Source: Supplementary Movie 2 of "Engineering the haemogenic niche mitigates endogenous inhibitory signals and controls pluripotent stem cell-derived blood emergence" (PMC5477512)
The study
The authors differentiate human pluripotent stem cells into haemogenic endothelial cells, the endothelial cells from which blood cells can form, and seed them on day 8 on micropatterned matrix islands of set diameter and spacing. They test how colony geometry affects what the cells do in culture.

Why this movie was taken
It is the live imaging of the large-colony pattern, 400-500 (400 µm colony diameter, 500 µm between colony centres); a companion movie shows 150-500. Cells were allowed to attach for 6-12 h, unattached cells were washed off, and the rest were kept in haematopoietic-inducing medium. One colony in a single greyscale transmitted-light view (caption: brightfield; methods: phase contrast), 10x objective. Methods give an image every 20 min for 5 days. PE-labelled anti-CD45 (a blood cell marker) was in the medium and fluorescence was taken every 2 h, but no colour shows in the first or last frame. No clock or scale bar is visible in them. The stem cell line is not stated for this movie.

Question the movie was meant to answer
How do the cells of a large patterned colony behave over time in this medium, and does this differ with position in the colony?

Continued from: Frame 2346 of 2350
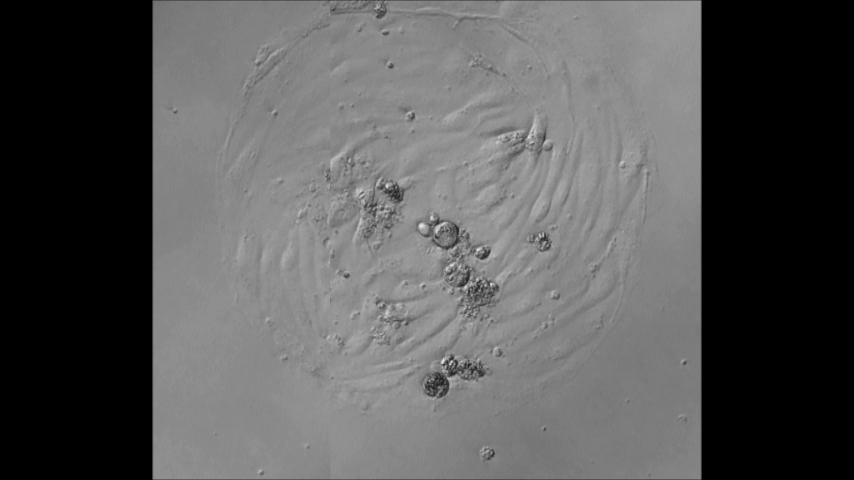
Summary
Haemogenic endothelial cells crawl, align with neighbours, divide and pull on their matrix, while the adhesive disc confines them. Times take 20 min for each image, held six frames, giving about 130 h.

By about 4 h, flat cells had become aligned spindles, some following the rim, and granular cells had gathered in the upper interior (frame 76). From then until about 59 h the sheet turned mostly clockwise at 2-4° per hour, while granular cells crawled along the margin, some against the flow. After an uneven transition it turned anticlockwise, clearest from about 84 h, ending in long arcs of spindles (frame 2346). Strands straightened part of the rim and then let go, around 50, 60 and 76 h.

Flat cells divided at about 55, 60, 70, 72 and 102 h: each rounded for under an hour, gave two daughters and re-spread. Granule-rich cells instead rounded singly into coarse spheres about 30 µm across, the first by about 33 h. Bead-like fragments and ballooning showed death, and by 98 h round bodies lay at centre and rim (frame 1761). Some rounded cells re-spread, so rounding alone did not fix fate.

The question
The movie answers partly. It clearly shows a large colony remaining a motile, adherent and proliferating sheet, with only scattered rounding and death (frames 76, 671, 1761, 2346). Position affects movement: rim cells stretch and travel along the border (frame 671), whereas inner cells swirl and carry round bodies. Position does not clearly determine rounding. The late central gathering partly reflects transport, and one of its two large spheres began as a rim cell.

In the companion 150-500 colony, smooth round cells about 15 µm across first settle on the sheet near 69 h and number ten or so by about 89 h; its caption reports CD45-positive cells. Here only a couple of small, loose spheres appear near the lower margin after about 89 h, and they do not accumulate. That contrast suggests that less blood forms in the large colony, but it compares one colony with one colony. Neither movie shows fluorescence, so CD45 is not measured in either view, and cells that floated away would be missed.

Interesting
1. The sheet reverses its rotation at about 59-65 h. Confinement and neighbour alignment could produce rotation, and the reversal argues against fixed handedness. In a model, bursts of synchronous division sometimes reversed rotation in rings of confined cells (PMC4686989); four of the five divisions seen fall between 55 and 72 h, but they are few and not synchronous. I am confident of both directions, not of the cause. Measure velocity fields in many colonies of different sizes, with division blocked or actin and myosin weakly inhibited.

2. Granule-rich cells form a distinctive, mobile population: they run along the rim, and the large spheres traced back come from them. They could be stressed cells, cells taking up debris, or a separate lineage. Confidence is moderate that they differ, low on identity. Track them with lysosome and lipid dyes, then stain for endothelial, mesenchymal and blood markers.

3. Dead material persists for hours and collects with the large spheres near the centre. Slow clearance plus sheet flow makes a mixed cluster that could be mistaken for budding blood, but its spheres are about twice as wide as the companion's round cells. Confidence is moderate for gathering, low for its components. Combine bead tracers, a live caspase reporter, a membrane-integrity dye, RUNX1 reporter and CD45.

